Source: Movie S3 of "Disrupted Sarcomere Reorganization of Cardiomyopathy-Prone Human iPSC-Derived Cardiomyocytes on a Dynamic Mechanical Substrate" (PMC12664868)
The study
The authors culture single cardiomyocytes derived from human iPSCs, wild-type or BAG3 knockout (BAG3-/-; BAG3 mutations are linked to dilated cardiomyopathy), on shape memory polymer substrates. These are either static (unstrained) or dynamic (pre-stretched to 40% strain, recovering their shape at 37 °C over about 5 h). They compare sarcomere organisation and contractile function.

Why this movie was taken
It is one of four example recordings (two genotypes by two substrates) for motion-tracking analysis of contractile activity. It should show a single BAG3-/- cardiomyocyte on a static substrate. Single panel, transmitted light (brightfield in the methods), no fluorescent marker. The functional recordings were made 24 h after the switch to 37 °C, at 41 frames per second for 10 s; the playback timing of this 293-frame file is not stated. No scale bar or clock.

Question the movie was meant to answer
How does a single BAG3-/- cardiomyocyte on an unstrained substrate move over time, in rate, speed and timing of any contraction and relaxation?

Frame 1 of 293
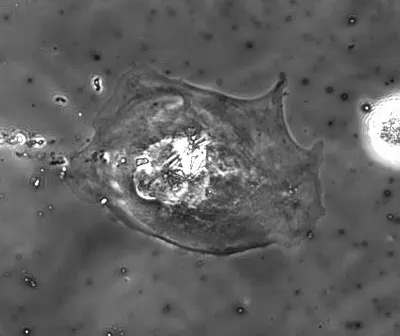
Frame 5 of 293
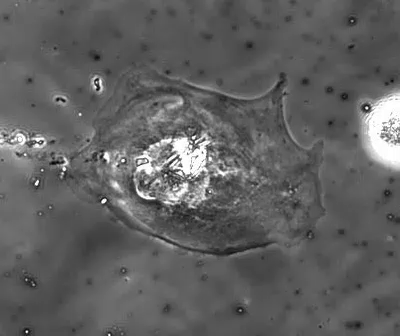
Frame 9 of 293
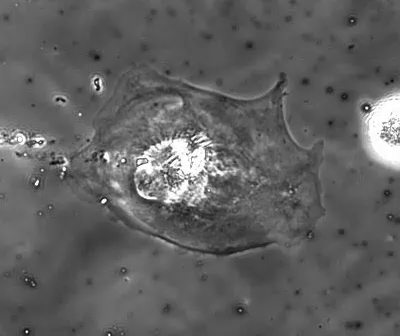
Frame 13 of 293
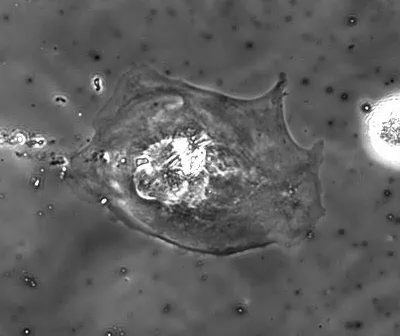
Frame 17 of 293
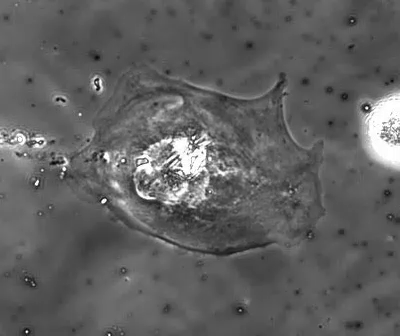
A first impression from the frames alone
Bundles of needle-like bodies packed in the beating cell's perinuclear region. Frames: straight, sharp-ended, highly refractile bodies lie in roughly parallel or V-shaped groups, persist through the whole movie and return to the same resting arrangement after each beat. Known: BAG3 with HSP70 helps clear force-damaged Z-disc proteins, and its loss can leave aggregates, though aggregates are not usually needle-shaped in transmitted light. Inference: they could be crystals, stiff fibre bundles, membrane folds or protein deposits. If they are intracellular and specific to BAG3 loss, they would be a label-free sign of failed clearance; the background mentions nothing like them.

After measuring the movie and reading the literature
Bright streaks on one beating cell look compliant
Straight bright streaks over the centre of one beating heart cell are really in the movie, but in all five measured the ends draw together at every one of 18 beats, which suggests soft tissue rather than flat, stiff needles; what they are is untested, and nothing ties them to loss of BAG3.

No test that could identify these streaks can be run on this movie: there is no depth, membrane, polarisation or staining data, and only one such cell. What follows is therefore about how they move.

The cell beats about 19 times and carries a thick, very bright patch over its centre. In the patch are straight bright streaks, some parallel and some in a V, present throughout and returning to the same resting place after each beat. The first reader's description is largely right. The suggestion that they are needle-like deposits left by failed BAG3 clearance is not supported.

Stiff needles lying flat would move but keep their length. In five of five streaks measured, the ends draw together in 18 of 18 beats, by 3 to 13 %, while resting frames agree within about 0.2 %. The tracker recovered a known shift and a known compression. Only the two left streaks shorten more than random points in the patch; the other three simply follow the tissue. Beside the upper group, an extra ridge appears at each contraction and is not made by shifting or squeezing the resting image.

The likeliest reading, at about 45 %, is compliant ridges: folds of the cell surface or of a remnant stuck to it. That is inferred. Several measurements do not favour it. The left streaks do not move closer together; the teeth at the patch edge do not multiply; a second extra ridge fails its control; and the patch brightens with each beat, so focus may contribute. Nearly half of the fan-shaped group is saturated. Contractile fibre bundles are a serious rival, and rigid rods that tilt by some 13-30 degrees would also look shorter. A small rectangular body keeps its length and could be a crystal or shard, but it is a weak control because the tissue there hardly moves.

Nothing ties the streaks to BAG3. They are absent from both wild-type cells and from the other BAG3-null cell, so they appear in one of four movies. Figure 5 shows a different static BAG3-null cell without visible streaks, and its wild-type labels disagree with the movie order.

The paper does not mention the feature. The nearest papers opened report sarcomere-embedded ubiquitinated protein or fluorescent aggregates, not streaks. No printed match was found, but that mostly shows how incidental the feature is. Interest is low.

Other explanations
Stiff or contractile fibre bundles, 20 %. For: shortening along the long axis is what a contractile bundle does, strongest in the left pair whose spacing did not narrow; long bundles are seen in fixed BAG3-/- cells. Against: far brighter than anything else in the cell and confined to the patch. Untested.
Rigid crystals (lipid, precipitated compound, salt), 15 %. For: straightness; a sharp-cornered rectangle that keeps its length (weak control). Against: shortening in 5 of 5 streaks. Escape: rods flat at rest that tilt by about 13-30 degrees would shorten as measured; not excluded.
Debris, polymer shard or remnant of a dead cell on top or below, 12 %. For: bright round bodies and debris are common in these fields; the left part hardly moves. Against: the upper, lower and right parts of the patch move 1-1.6 px with the beat while off-cell marks do not.
Protein deposits from failed BAG3 clearance, 3 %. For: the presumed genotype. Against: no stain, absent in the other BAG3-/- movie, and no needle-like form in passages opened.
Focus or optical effect making streaks or ridges vary, 5 % as the whole cause, likely a contributor. For: brightening at each beat. Against: the streaks are there in every phase.

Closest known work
Nearest opened besides the source: PMC8134551 (opened, keyword passages): reduced BAG3 leaves ubiquitinated protein embedded in the sarcomere rather than in aggregates; same pathway, but tissue and mice, and no needle-like bodies in those passages. PMC9454684 (opened, keyword passages): ACTN2-mutant iPSC cardiomyocytes with fluorescent protein aggregates; different gene, no label-free streaks in those passages. PMC12664868 (source, opened): same movie, feature not described. Not opened, abstracts only: PMC8196106 (BAG3 P209L mice, aggregates), PMC6018151 (contracting actomyosin sheets buckle; purified gel), PMC13273072 (abnormal intracellular cholesterol in dilated-cardiomyopathy iPSC cardiomyocytes). Left as new: only an undescribed bright streaked patch in one cell, with compliant motion; no mechanism.

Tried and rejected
The first point-tracking length test failed its own self-test (a 0.6,-0.4 px shift read as about 1,-0.85, an aperture problem); its lengths were dropped and replaced by a fit that passed. The same call-9 style of sub-pixel fit was used for patch displacements, so those are approximate to a few tenths of a pixel where texture is striped. Optical-flow strain is unreliable where the patch saturates or brightens. Rim-tooth counting gave no consistent rise. The left-stripe narrowing suggested in a check was not reproduced by a check. Searches for needle crystals, membrane wrinkles, compound precipitates and refractile debris found no matching report. All 40 calls are used, so no further test could be run at the final check.

